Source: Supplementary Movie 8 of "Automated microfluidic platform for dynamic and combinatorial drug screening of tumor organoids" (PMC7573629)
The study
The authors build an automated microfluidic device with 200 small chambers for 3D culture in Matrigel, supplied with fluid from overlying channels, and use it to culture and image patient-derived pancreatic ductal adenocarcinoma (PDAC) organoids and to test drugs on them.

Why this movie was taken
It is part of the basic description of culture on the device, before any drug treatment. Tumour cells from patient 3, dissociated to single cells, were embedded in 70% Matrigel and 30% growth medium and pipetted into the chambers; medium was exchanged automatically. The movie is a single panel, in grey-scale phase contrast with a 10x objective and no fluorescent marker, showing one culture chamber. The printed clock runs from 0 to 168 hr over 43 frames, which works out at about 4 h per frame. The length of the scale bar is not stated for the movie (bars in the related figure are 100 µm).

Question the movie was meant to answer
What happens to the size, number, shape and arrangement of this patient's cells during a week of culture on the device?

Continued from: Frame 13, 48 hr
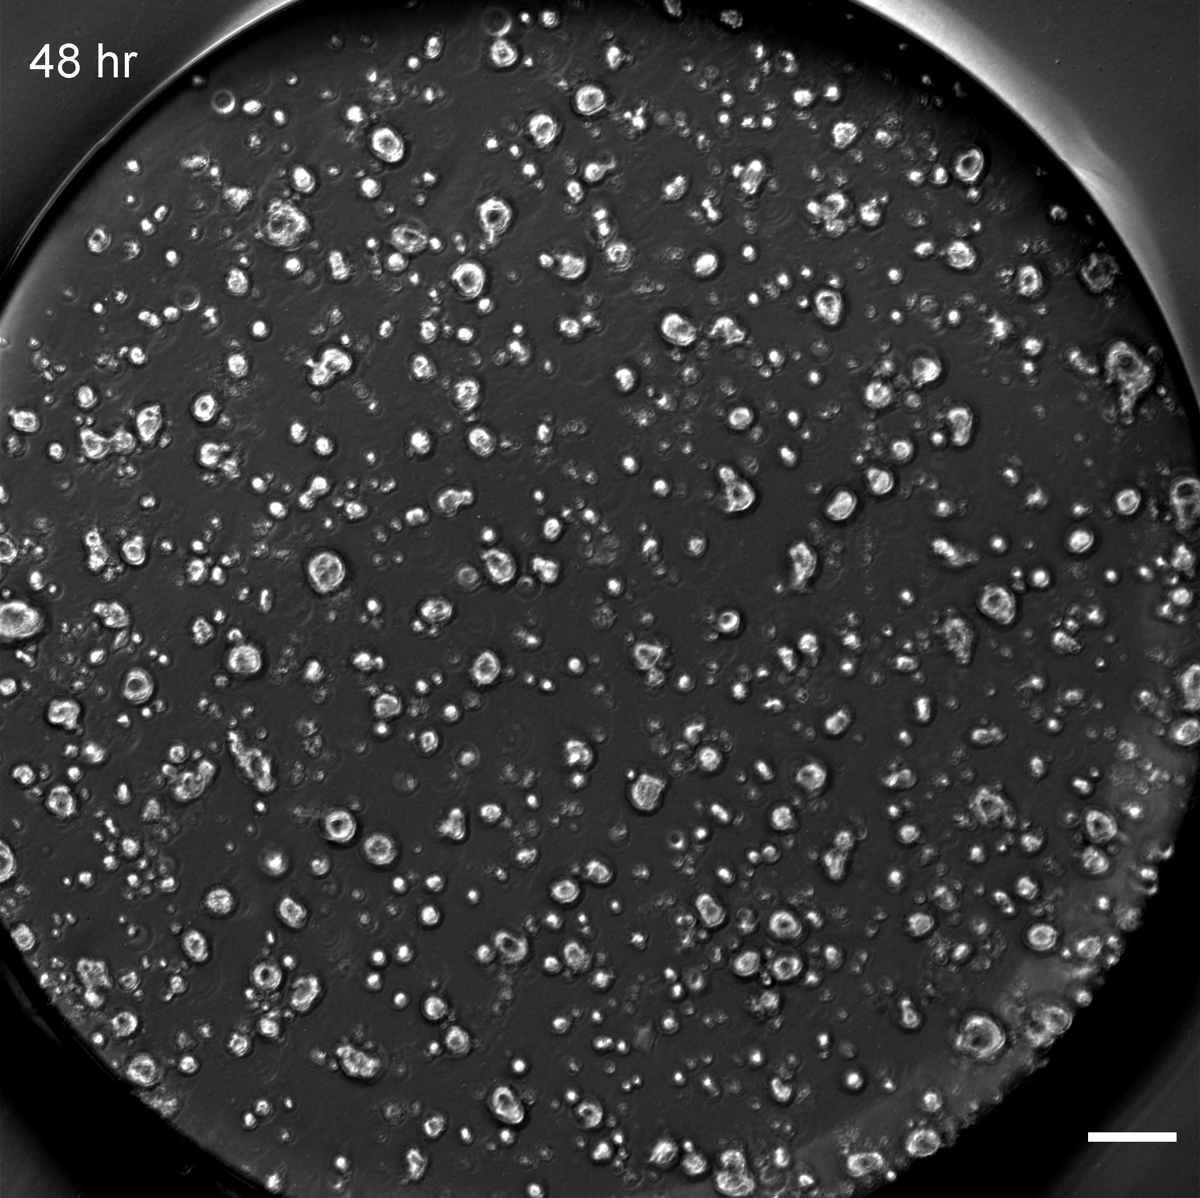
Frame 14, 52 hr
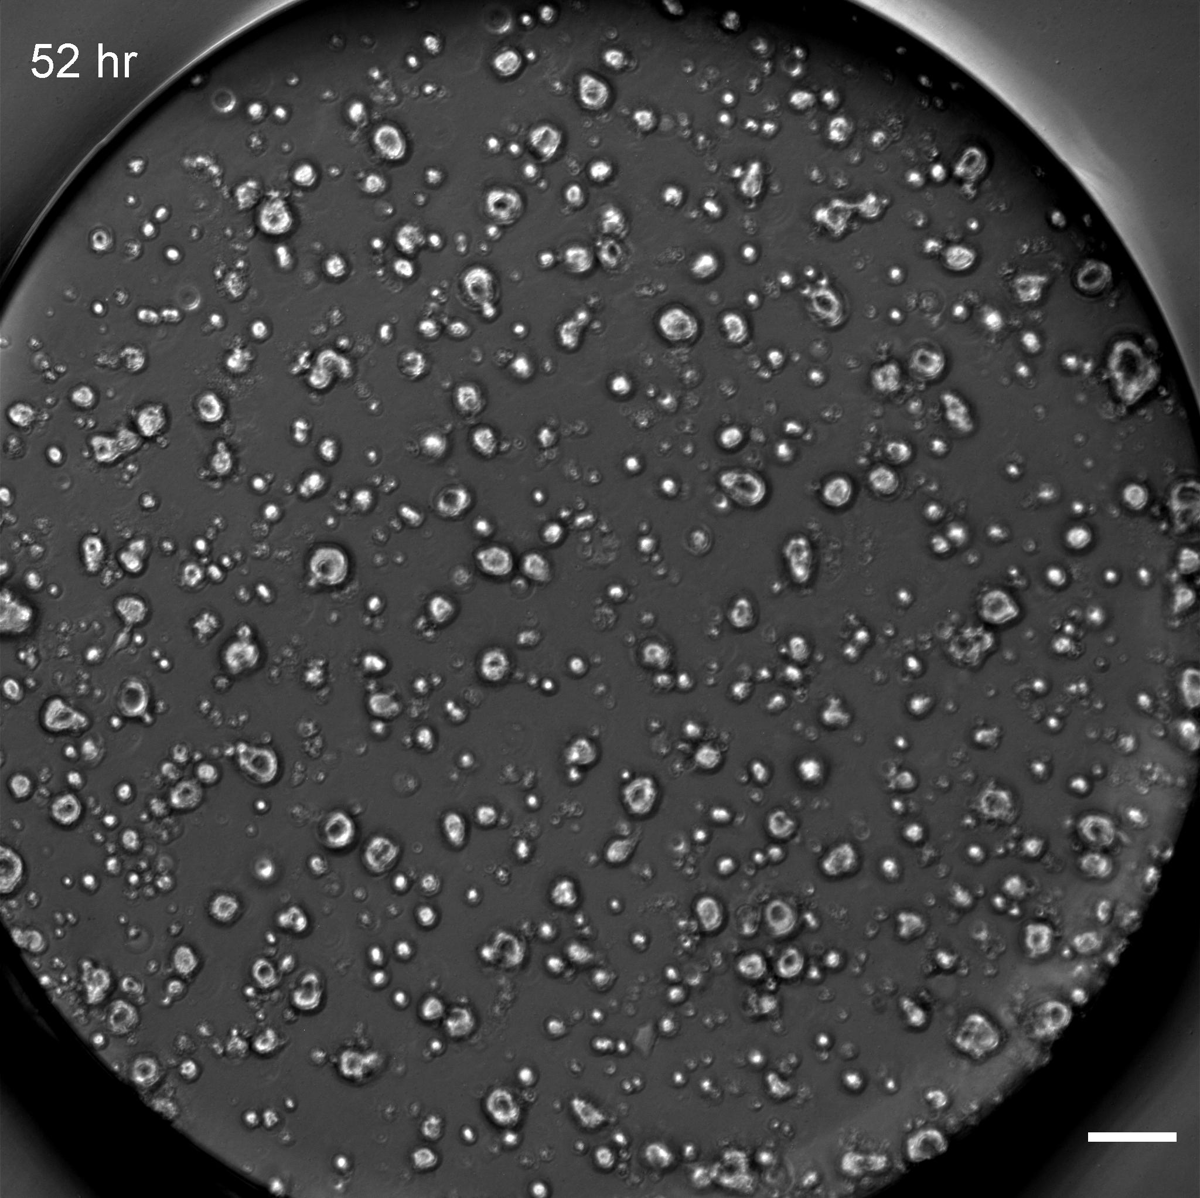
Several of the bodies that had lost their smooth outlines round up again within 4 hours, so the stretching was reversible. The ragged streak on the left shortens into a compact oval, the tapered pair rounds, and the large body near the wall draws in most of its trailing tail. Cells in these clusters probably alternate between pulling on matrix and contracting together through cadherin-linked actomyosin. The ring-like body at the upper wall regains a clear oval rim, so my suggestion that it was dying now looks unlikely.

Other bodies move the opposite way: a smooth ring near the lower wall becomes angular, so compaction is not permanent either. A peanut-shaped body left of centre becomes a round one with a dark centre, fitting completed merging, though an early lumen remains unproven. New contacts form as well, with neighbours joining into a chain in the upper part of the chamber. A spindle-shaped cell beside one left-hand cluster extends a thin process to it, probably a motile cell. The tight group still has not fused.

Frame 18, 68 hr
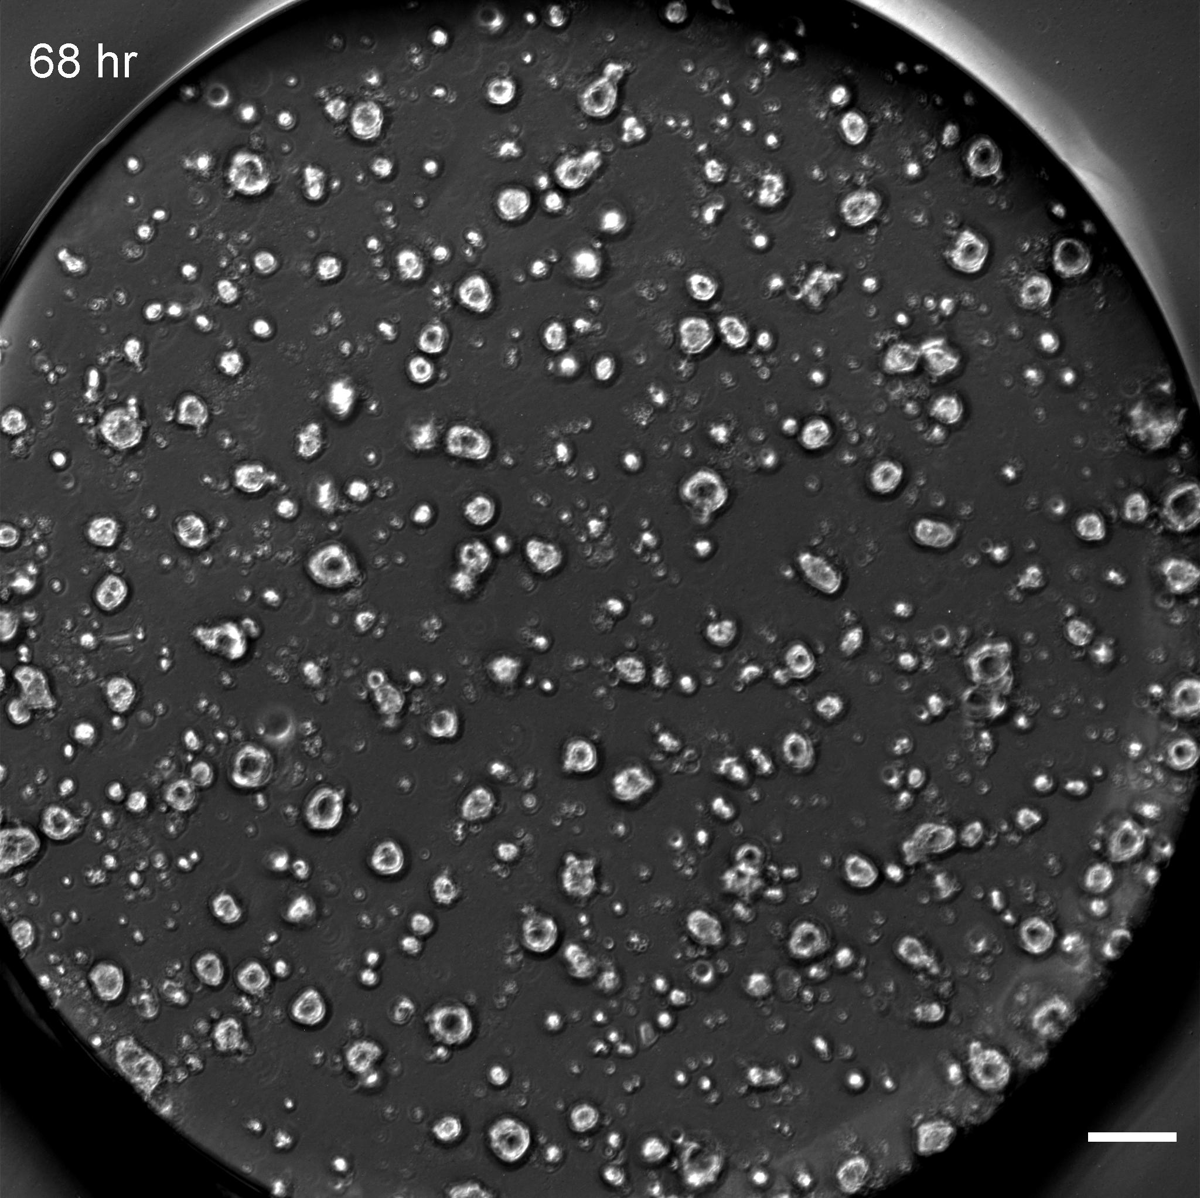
Assembly now moves from new contacts to completed fusion, leaving visibly fewer, larger bodies. In the upper left, a large body takes in its attached neighbours within 4 hours and rounds into a broad ring by 60 hr. A joined pair near the left wall becomes ragged at 60 hr, then a compact round mass by 64 hr. The upper chain also appears to condense into one oval body. Roughness can therefore be a stage in remodelling, probably while cells exchange neighbours before cortical tension smooths the surface.

Fusion does not always resolve quickly: a touching pair toward the right becomes a large, still-lobed mass. The big body at the right wall loses its clear rim and turns granular by 68 hr; death, shedding or defocus could explain this. The tight lower group has lost its earlier arrangement, though its members cannot be traced individually. Several ring-like bodies persist, fitting possible lumens, while division may add to growth unseen.

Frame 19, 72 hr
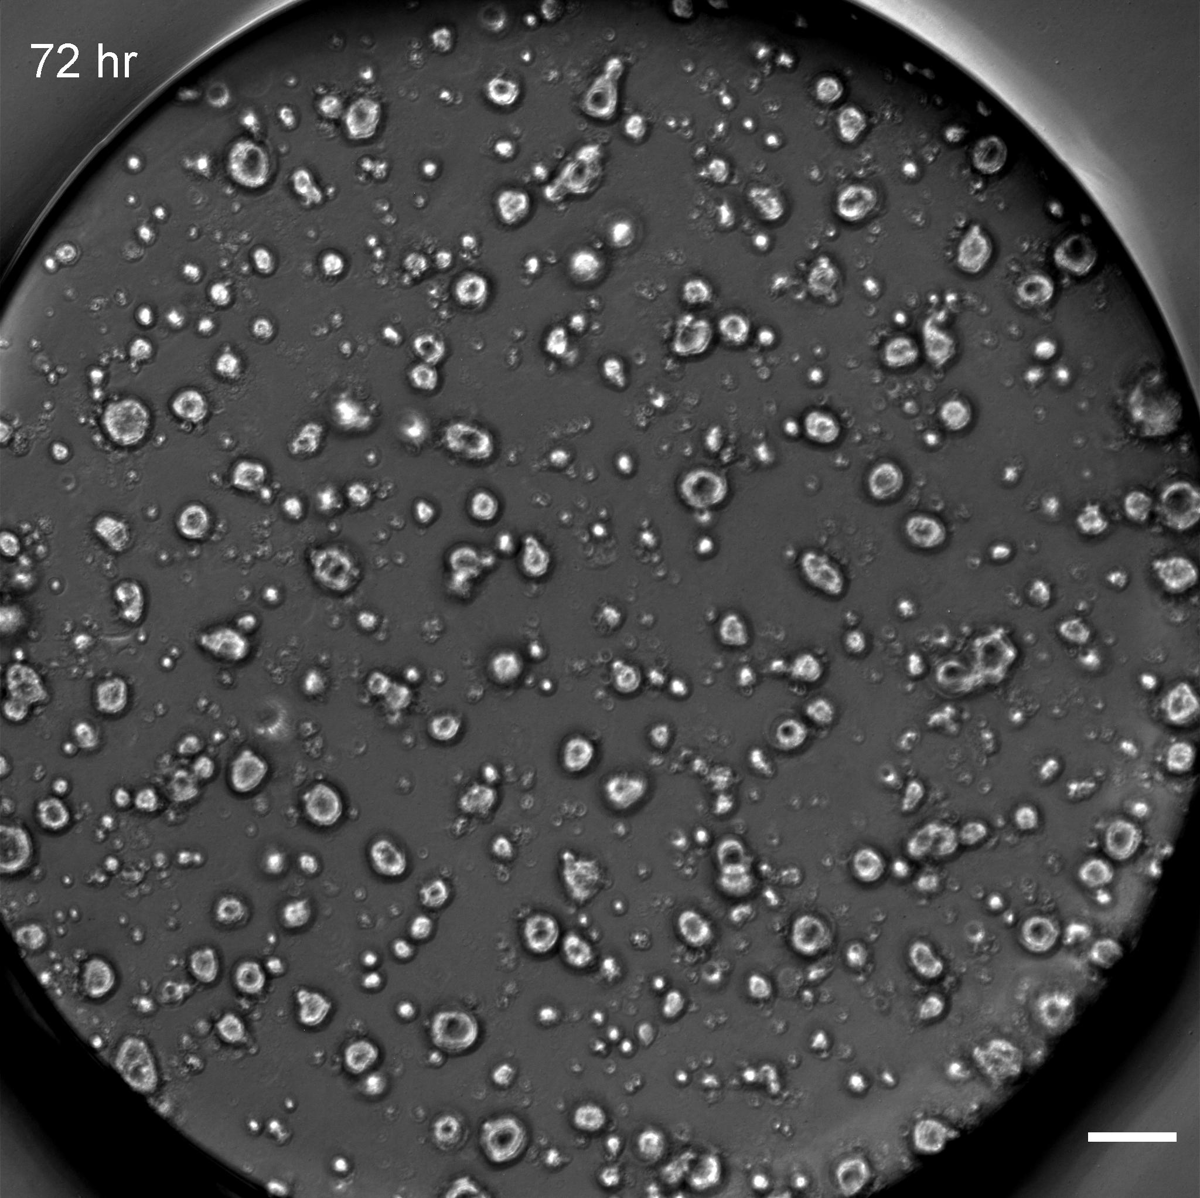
Joined bodies are now rearranging internally as well as merging, and the same region shows both tightening and loosening. Toward the right, a large lobed pair changes from stacked to side by side within 4 hours while keeping two separate rings. Its cells probably share cadherin contacts and pull on the matrix together, but the two parts have not become one tissue. If the rings enclose lumens, these have not joined.

Below it, a ragged clump tightens into a two-part body, and a tailed mass draws in its tail to become two-lobed. A rough body at the upper left also smooths into a ring, fitting renewed cortical contraction. In contrast, a ring near the lower right wall turns granular and irregular, and one left of centre becomes ragged, through remodelling, death or focus. Another touching pair toward the right shows a gap again as one member stretches, so contact does not guarantee fusion. The granular body at the right wall has not regained its rim.

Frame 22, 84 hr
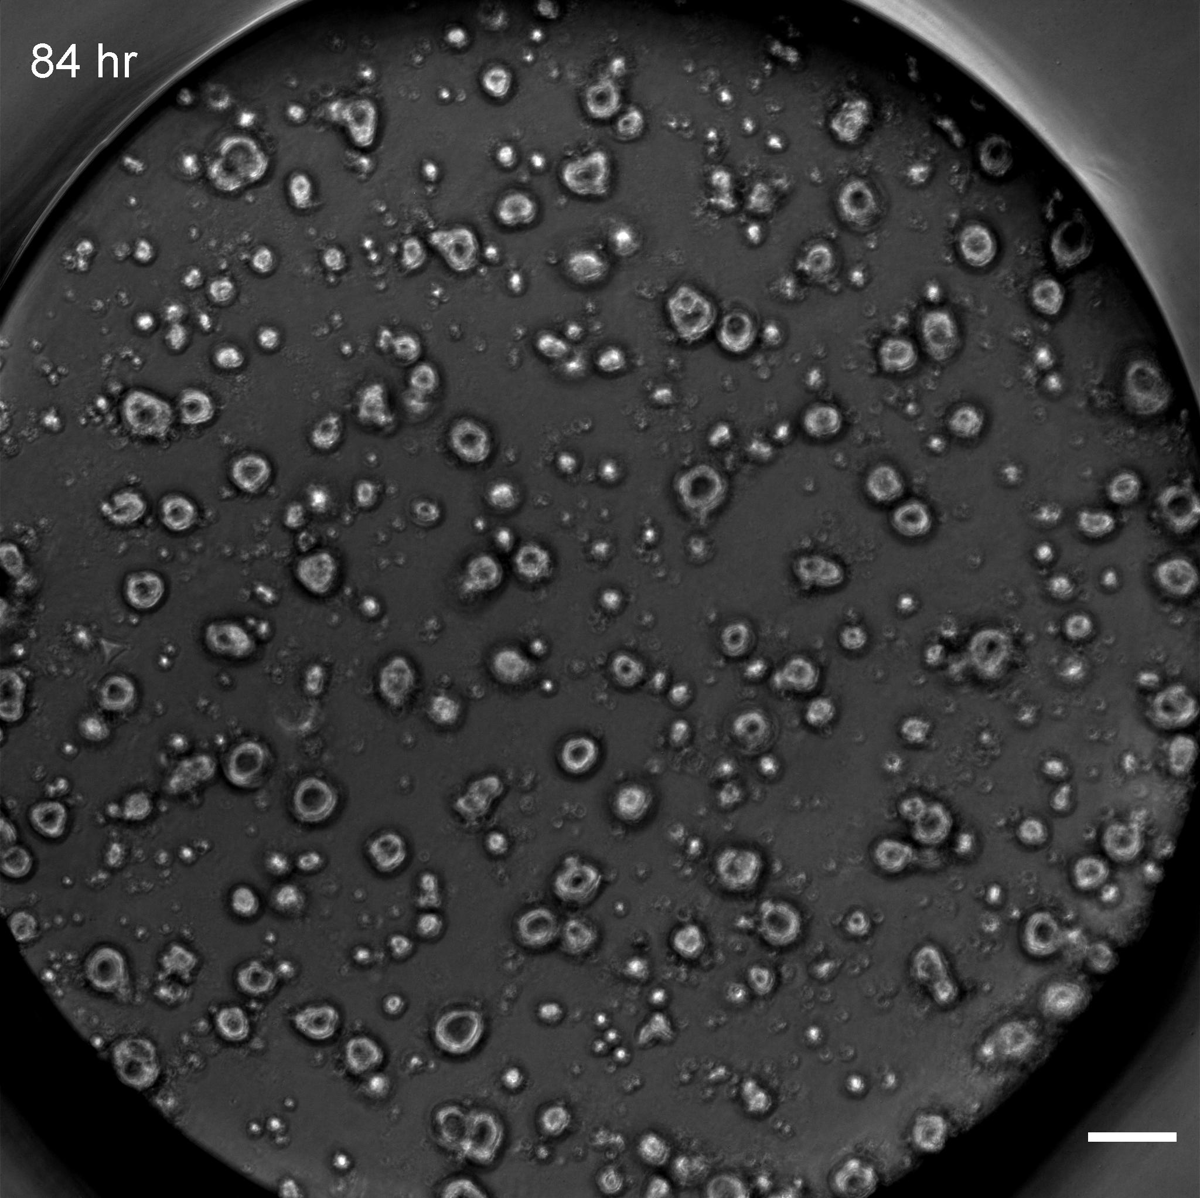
Tissue bodies are now maturing as well as fusing: many organise into smooth shells around a darker centre. Left of centre, two neighbouring ovals become progressively clearer rings over 12 hours, and an irregular small body near them rounds into one. Such gradual, repeated change strengthens the case for lumens. Mouse PDAC organoids make them both by fluid intake and by death of central cells (PMC11269295); this movie cannot tell which, and a small focus change could also sharpen the rings.

Simplification takes other forms alongside. The lobed pair toward the right is essentially one ring by 84 hr, but this may not be fusion: the main ring gets no wider, while its partner is still a small second ring at 80 hr and then loses its rim, leaving only ragged material beside it. The partner may have been absorbed, shed or have died. A stacked pair below centre becomes one body within 4 hours, then a rounder ring. Near the lower wall, two separate rings meet by 80 hr but remain distinct.

The granular body at the right wall regains an oval rim, making its death unlikely. On the left, a flat triangular cell has become clear, probably spread on a surface. Many small bodies remain unincorporated.

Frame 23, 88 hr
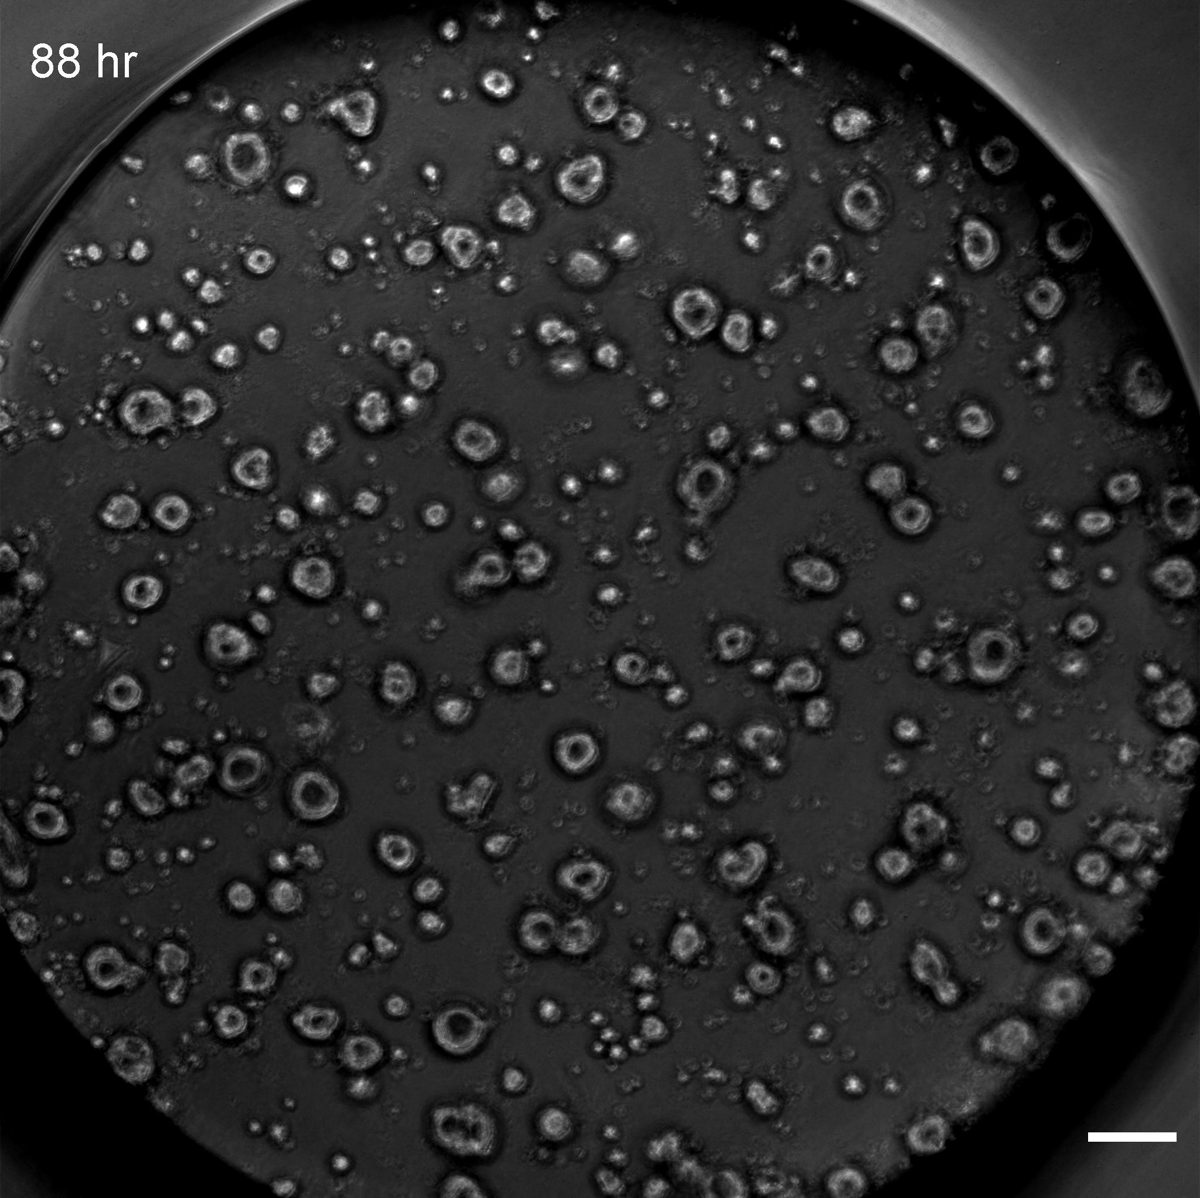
Outer fusion and the joining of cavities now look like separate steps, with the outer surface closing first. Near the lower wall, the two rings that met by 80 hr now share one outline but keep two dark centres, as if their cells joined around the outside while a wall still divides the interior. Elsewhere, lobed or divided bodies, one at the upper left and one above centre, simplify within 4 hours into smoother rings around one broader dark centre. If these are lumens, cells in the partitions have probably rearranged while fluid pressure and cortical tension rounded the whole.

Several angular bodies also round up, and a two-part body right of centre becomes one oval. Remodelling still runs both ways: two rings right of centre, in the lower half, become irregular. Other touching pairs stay distinct, and many small cells remain outside the organoids.

